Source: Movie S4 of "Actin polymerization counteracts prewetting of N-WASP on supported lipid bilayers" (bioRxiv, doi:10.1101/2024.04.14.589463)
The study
The authors rebuild part of the actin cortex from purified proteins, without cells. They ask how N-WASP, an activator of actin nucleation, behaves in solution and on supported lipid bilayers (flat artificial membranes on glass), and how N-WASP and actin affect each other. The work is motivated by cortical condensates, short-lived spots rich in N-WASP and actin in the C. elegans oocyte.

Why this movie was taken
It is the bilayer test with actin present; a companion movie shows the proteins in bulk solution. Full-length C. elegans N-WASP (WSP-1, His-tagged, 100 nM, 10% 488-labelled, green) is mixed with actin (1 µM, 10% Alexa 647-labelled, magenta) and unlabelled Arp2/3 (100 nM) in actin polymerization buffer with 150 mM KCl. The His tag binds nickel lipids in the bilayer (1% in these experiments). Single panel, two colours merged; one confocal plane close to the bilayer. The printed clock (min:sec) runs from 00:00 to 20:00 over 121 frames, so about 10 s apart. Scale bar 5 µm.

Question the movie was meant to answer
How are WSP-1 and actin distributed on the bilayer, and does either distribution change over time when both are present with Arp2/3?

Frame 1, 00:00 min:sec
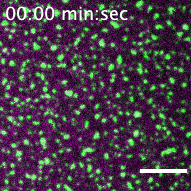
This is a minimal actin cortex built from purified proteins on a membrane. WSP-1, the worm N-WASP, is held on the bilayer by its His tag, which stands in for the lipid and Cdc42 interactions that recruit N-WASP in cells. From other work, N-WASP's C-terminal VCA region binds actin monomers and Arp2/3, and activated Arp2/3 starts new filaments as branches from existing ones. N-WASP is normally autoinhibited, and crowding it on a membrane favours Arp2/3 activation. The experiment asks whether WSP-1 and actin organise each other here, and whether that organisation changes over time.

WSP-1 is already clustered when the clock starts: it is concentrated in more than 200 separate patches, typically about 0.5 µm across and rarely above 1 µm, with little signal between them. A few are elongated or lobed, perhaps neighbours that touched or merged without rounding up, although one frame cannot show this. Actin is mostly a diffuse, grainy background, probably largely monomers or short filaments in the solution just above the bilayer. About two thirds of the WSP-1 patches also carry raised actin signal, more in brighter patches, so the condensed WSP-1 probably already concentrates actin, most simply by VCA binding monomers; some bleed-through between channels cannot be excluded. No filament network is visible. WSP-1 clustering is therefore ahead of any obvious actin assembly.

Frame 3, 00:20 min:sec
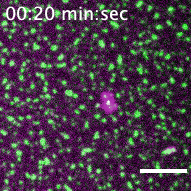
Actin has begun assembling explosively, but only at isolated WSP-1 sites. A small, dim WSP-1 patch gained a compact actin spot by 00:10, about 1 µm across. Ten seconds later the actin covered roughly 2.2 by 2.3 µm, engulfing neighbouring WSP-1 puncta. A lag followed by rapid spread fits autocatalytic Arp2/3 branching: once WSP-1 and Arp2/3 have a first filament to branch from, each branch offers sites for more. The actin edge moved roughly 50–70 nm/s, faster than the ~30 nm/s expected of one filament elongating in 1 µM actin. Several nucleation sites or outward pushing could contribute. So could WSP-1 itself, because surface-clustered WASP-family proteins can hand monomers to barbed ends and speed elongation (PMC5753033). A seed filament may have landed from solution, but the later growth is local.

The central WSP-1 spot also looks brighter, which could mean recruitment or retention by actin, but the movie's limited colour range under such strong actin makes this one reading uncertain. A second, elongated patch gained actin by 00:20, mainly along one edge. Most other patches stayed in place without igniting, including larger ones, so patch size alone does not set when actin starts.

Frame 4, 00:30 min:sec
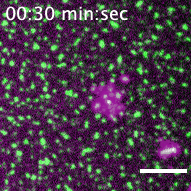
Actin assembly is now spreading as a branching front and igniting new sites. The first network grew to about 3.7 by 4.5 µm, roughly tripling its area in ten seconds, with its edge advancing about 75–105 nm/s. WSP-1 patches stayed almost in place as actin reached them, so the network is growing over or around them rather than sweeping them outward. Lobes at several of these patches suggest a relay, in which arriving filaments serve as primers for Arp2/3 on fresh WSP-1, though uneven filament growth could look the same. Whether the interior is also becoming denser cannot be judged, because the actin display appears to be rescaled from frame to frame.

The elongated WSP-1 patch now sits in an actin halo about 2.4 µm across that extends furthest on the side where actin first appeared; the patch itself keeps its shape. A small WSP-1 patch beside the main network, still separated by a gap, gained its own actin spot, and another network is entering at the field's edge. Patches away from these sites remain without obvious actin assembly, so ignition is still rare and local.

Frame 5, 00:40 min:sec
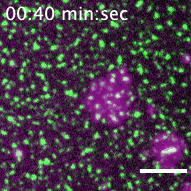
Actin assembly is now advancing on two fronts: existing networks keep spreading, and new sites are igniting far from them. The main network reached about 5.5 by 6.2 µm, doubling its area again and absorbing the small neighbouring actin spot, so part of its upward extension is fusion rather than one advancing edge. The actin around the elongated WSP-1 patch grew to nearly 4 µm across, with its edge moving at roughly 70 nm/s. That the area doubled again within ten seconds fits growth that is still feeding on itself, with fresh WSP-1 supplying activator wherever filaments arrive.

WSP-1 stays punctate inside the networks. The elongated patch turns paler because actin now overlaps it, but its WSP-1 signal is unchanged. Newly covered patches vary, some up and some down, with no typical gain, and the main network's original bright core has faded. Actin arrival therefore does not visibly recruit WSP-1 in general at this stage.

Isolated patches several micrometres away also gained actin. A spreading front cannot easily explain these; independent nucleation or capture of drifting filaments could. Ignition is therefore becoming more frequent, although most patches remain without obvious actin assembly.

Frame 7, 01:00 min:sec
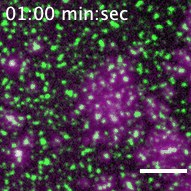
Actin nucleation is now happening across the bilayer, while the first network's spread slows. By 00:50 a large WSP-1 patch far from any front had ignited. By 01:00 several more isolated patches carried actin spots or haloes 1–2 µm across, while many neighbours still had none. Such scattered, staggered starts favour chance priming of individual patches, by spontaneous nucleation or captured filaments, over one travelling wave.

The main network reached roughly 7 by 9 µm, partly by merging with actin that appeared around patches just beyond its lower edge. Its upper edge advanced only about 40 nm/s and its left edge slowed to about 10 nm/s in the last ten seconds, so the front is decelerating. Falling monomer or Arp2/3 near the bilayer could do this, as could filaments growing up and out of the imaged plane. The dimmer interior and darker gaps do not decide between these, because the actin display appears rescaled from frame to frame.

WSP-1 patches stayed in place under actin, and the elongated patch kept its shape and WSP-1 signal.

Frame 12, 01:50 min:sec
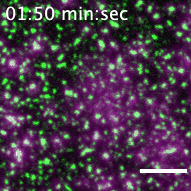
Actin assembly is shifting from runaway spread to many small, local networks. Dozens of WSP-1 patches now carry actin spots or haloes, including several near the upper edge that were bare at 01:00, but these late starters stay compact, about 1–1.5 µm across, instead of expanding as the first network did. The main network's upper edge moved only about 0.4 µm in 50 s, nearly all of it before 01:20. Free monomer running down as nucleation sites multiply would explain both. So would exhausted Arp2/3, or growing barbed ends tying up WSP-1: with no capping protein listed here, free barbed ends can hold WH2 domains in a nucleation-inactive state (PMC8429771). The movie does not report free monomer, so it cannot choose. Some patches, including large ones, still lack obvious actin assembly.

Inside the main network actin took on a faintly fibrous texture. WSP-1 is beginning to decline: the typical patch has lost 5–10% of its contrast, much the same under the main network as in actin-poor areas. Losses are more uneven under the network, where about a quarter of patches lost over 30%, but this is only a hint that actin disperses, masks or lifts WSP-1. The elongated patch narrowed and dimmed. Surviving patches barely moved.

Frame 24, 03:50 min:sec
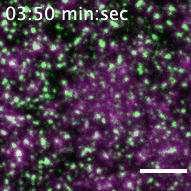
Actin assembly has slowed from explosive spread to gradual filling-in of WSP-1 patches. The main network's outline barely moved in two minutes, whereas it had crossed micrometres within tens of seconds earlier. Actin contrast above noise rose until about 02:00 and then held level, which suggests that net build-up near the bilayer ended then. Many patches that lacked obvious actin at 01:50, including those left of the main network, now carry a weak actin signal. One near the upper left gained a distinct spot and a neighbour a small halo, but neither launched a spreading network. Low free monomer is one reason growth could stay this local; limiting Arp2/3, or WSP-1 held by free barbed ends, are others. The weak signal could be short filaments or monomers bound to WSP-1's VCA region.

WSP-1 patches stayed in place without obvious fusion, so actin is decorating them rather than gathering them. They are also losing WSP-1 more generally: the typical patch has now lost about 15% of its initial contrast, in actin-poor areas as well as under the networks. The clearest local cases are a patch left of the main network and one below it, which lost their compact cores. Bleaching may contribute, so dispersal by actin remains only a possibility.

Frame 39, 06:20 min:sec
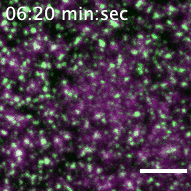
Actin spread has stopped, but WSP-1 is steadily leaving its patches. The main network gains no ground, the gap to its left stays nearly empty of actin, and no new network spreads in 2.5 minutes. This would fit free monomer having fallen towards the critical concentration, where filament growth and loss roughly balance. The listed mix contains no cofilin to sever or disassemble filaments, which probably helps the networks persist, whereas the oocyte's cortical condensates are short-lived. The actin pattern is not frozen: the lower-right network around the elongated patch is becoming less prominent, while some actin-poor patches gain a little.

Across the field the typical WSP-1 patch has now lost about a quarter of its initial contrast, and WSP-1 signal between patches is rising. Bleaching alone would dim both, so part of the WSP-1 has probably moved out of patches onto the surrounding bilayer or into solution nearby. Patches under the main network and in actin-poor areas lose similar fractions, so the loss does not follow local actin density. The patch at the main network's left edge shows it clearly, its compact core having broken into smaller puncta by about 04:20. Patches neither moved nor fused, so WSP-1 appears largely immobile rather than freely fluid.

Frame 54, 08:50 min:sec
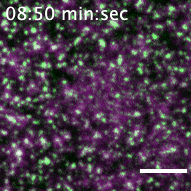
The networks remain stalled while WSP-1 keeps draining from its patches. No spreading network ignites, the main network does not advance, and actin still does not spread into the neighbouring gap even though WSP-1 patches border it. WSP-1 on the membrane is therefore not enough to sustain growth now; low free monomer, exhausted Arp2/3 or WSP-1 held inactive at barbed ends would look alike. The large-scale actin pattern is close to that at 06:20 but slowly evening out, with the lower-right network less prominent and the dark area at the upper right less empty. Stalled growth therefore does not mean static filaments.

The typical WSP-1 patch has lost about 30% of its initial contrast, and the signal between patches has risen further. The loss is field-wide: actin-poor patches have fallen to about two thirds, like those under the main network. That weakens the earlier idea that actin covering a patch drives its dispersal, although soluble actin or Arp2/3 could act everywhere. In the actin-poor upper right, the upper part of a lobed WSP-1 cluster is dimmer, on the scale of fluctuations seen elsewhere. Patches hold their positions without fusing or rounding up.

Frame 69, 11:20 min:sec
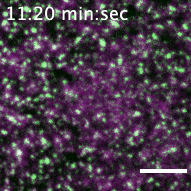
Actin stays stalled: no new network spreads, no front advances, and the gap beside the main network is still nearly empty. The pattern preserves the history of early ignition, but fading: broad areas mark the sites that started first and compact haloes the late starters, yet both stand out less from their surroundings than they did. In oocytes, cortical condensates live only about 10 s, losing WSP-1 and Arp2/3 first and F-actin afterwards (PMC9477739). Here any turnover is far slower, probably because this mix lacks the cell's filament turnover and monomer recycling.

WSP-1 patches keep their places and irregular shapes, even where neighbours nearly touch, but the typical patch has now lost more than a third of its initial contrast. Patches in actin-poor areas lose as much as the rest, so no bare population has stayed bright. A small WSP-1 core inside an actin halo left of the main network is one of the stronger cases, fading to about half its early signal. The signal between patches has risen rather than fallen, which argues against bleaching as the sole cause and favours slow release or dispersal of WSP-1.

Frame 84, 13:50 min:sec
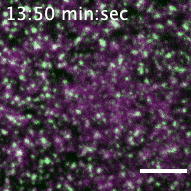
The actin networks are still stalled, and WSP-1 continues to thin out on a fixed map. Actin starts no new spreading network and the gap beside the main network stays empty. The early networks go on blending into their surroundings, and the main network's outline is now hard to trace in actin alone. Slow filament loss, subunit exchange or redistribution could do this, and the movie cannot separate them.

The typical WSP-1 patch is down to about 58% of its initial contrast, and the signal between patches remains raised. Small fluctuations ride on this decline: the WSP-1 punctum in the actin halo left of the main network, which the last note described as fading, is slightly brighter from 12:40 to 13:50 but regains only a fraction of what it lost. That could be rebinding, regrouping or a slight shift into the imaged plane.

In the actin-poor upper right a few WSP-1 patches also become dimmer or more spread out while keeping their positions, in line with the field-wide trend. Patches neither move nor fuse, so what changes is how much WSP-1 they hold, not where they are.

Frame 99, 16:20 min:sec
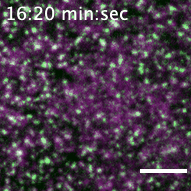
The actin networks remain stalled, with no new spreading network and the gap beside the main network preserved. The large-scale actin pattern of ten minutes ago is still recognisable but flatter: the lower-right network is now little above the field's average, whereas it was among the strongest areas at first. The networks are therefore long-lived without added turnover factors, yet not unchanging.

WSP-1 patches now hold only about half their initial contrast in typical cases, and the number still bright enough to stand out clearly has dropped from about 208 to about 172. In the actin halo left of the main network the punctum's slight recovery has ended and it resumes its decline. A faint WSP-1 punctum inside the main network also dims while actin around it persists, which suggests that assembled actin does not need the same amount of WSP-1 to remain. In the actin-poor upper right, a dimmed patch regains some brightness, so individual patches still fluctuate in both directions around the downward trend. Most patches stay fixed and unfused. A loss shared across the field, with positions kept, fits slow release of WSP-1 from anchored patches, with some contribution from bleaching.

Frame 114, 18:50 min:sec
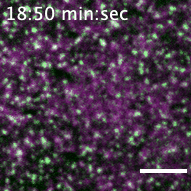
The actin networks remain stalled. No spreading network starts, and the gap beside the main network stays nearly empty of actin even though WSP-1 patches line its border. Actin and WSP-1 have had very different histories on this bilayer: actin went from diffuse to networked within about two minutes and then slowly evened out, while WSP-1 kept its places but steadily lost material from them.

Over these 2.5 minutes the WSP-1 decline slows. The typical patch stays near half its initial contrast, and most individual changes are small. A lobed cluster at the edge of the actin-poor upper right is dimmer by 18:50, whereas a few patches elsewhere are slightly brighter. Gains alongside losses fit slow exchange or local rearrangement, although slight focus changes could produce differences this small. The levelling may mean that release and rebinding are approaching balance, but bleaching complicates that reading. No patches visibly fuse or round up, so WSP-1 still gives no sign of behaving as a freely flowing liquid here.

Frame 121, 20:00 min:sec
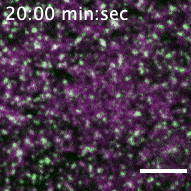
The actin networks end the movie still stalled: over the last 70 s no new network spreads and the gap beside the main network stays almost free of actin. WSP-1 patches keep their places, and their changes in this short interval are barely above frame-to-frame flicker.

Over 20 minutes, then, the two proteins behave differently. Actin started mostly diffuse, ignited at scattered WSP-1 patches, spread within about two minutes and then stalled, leaving networks and haloes that slowly blended into their surroundings. WSP-1 was clustered from the first frame and barely moved, but the typical patch ends with about half its initial contrast, while the signal between patches is higher than at the start. WSP-1 patches therefore seem to set where actin can start, while chance priming and probably the supply of monomer or Arp2/3 set when it starts and how far it spreads.

The actin-free companion movie on the same kind of bilayer does the opposite: WSP-1 patches appear after several minutes, brighten, keep a high contrast to 20 min, and at least one pair merges. That supports actin assembly limiting or partly dispersing WSP-1 patches. It is not proof, because Arp2/3 is also absent there and bleaching contributes, and within this movie the loss does not follow local actin density.

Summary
WSP-1, tethered to the bilayer by its His tag, acts as a local activator. From other work, its VCA region brings actin monomers to Arp2/3, which branches new filaments from existing ones. At 00:00 WSP-1 was already in over 200 discrete patches, while actin was mostly diffuse with slight enrichment at about two thirds of them. By 00:10–00:20 actin ignited at a few patches. The first network then spread at roughly 50–100 nm/s, reaching about 7 by 9 µm by 01:00 partly through merging, while distant patches ignited independently. Its front had nearly stopped by 01:20; by 01:50 dozens of patches carried compact haloes. Weak actin filled in at more patches until about 03:50. Afterwards no network spread, an actin-poor gap left of the main network persisted, and the networks slowly blended into the field. WSP-1 patches kept their places but steadily lost material: typical contrast fell to about 84% at 03:50, 63% at 11:20 and 48% at 20:00, while signal between patches rose.

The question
The movie answers most of this. Both distributions change. WSP-1 is patchy throughout, in fixed positions, but its patches fade by about half and become fewer. Actin goes from nearly diffuse (00:00) to networks centred on some patches (00:40), then to a widespread, uneven layer that slowly evens out (06:20–20:00). In the actin-free companion movie, WSP-1 patches instead appear after several minutes, brighten and persist, and at least one pair merges. Together these support actin assembly holding back or dispersing WSP-1 patches. The comparison is one movie each, lacks Arp2/3 on one side, and the clocks may not start at the same stage. Actin amounts cannot be compared between frames, because the actin display appears rescaled to the same histogram in each. How WSP-1 clustered before 00:00 is not shown.

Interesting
1. Patch size does not predict ignition. A small, dim patch ignited first while larger ones stayed bare. Ignition may need a chance primer filament or a particular WSP-1–Arp2/3 state. The observation is firm, the cause uncertain. Adding labelled preformed filaments, or imaging labelled Arp2/3, would test this.

2. Networks stop while WSP-1 patches remain at their border, and the gap persists. Monomer depletion, exhausted Arp2/3 and WSP-1 tied up by uncapped barbed ends (PMC8429771) would look alike. Adding fresh monomer, Arp2/3 or capping protein separately after 06:20 should show which restarts growth. Adding cofilin and profilin would test whether turnover makes the networks transient, as in oocyte condensates, which live about 10 s and lose WSP-1 before F-actin (PMC9477739).

3. WSP-1 fades across the whole field, as much in actin-poor areas as under networks, and bleaching alone would not raise the signal between patches. Actin may act through a shared pool, such as soluble actin competing for WSP-1, rather than only by covering patches; this is a guess. Latrunculin and actin-free-plus-Arp2/3 controls, a bleaching control and FRAP would separate release from bleaching; FRAP of a labelled lipid would test whether immobile patches reflect bilayer defects.

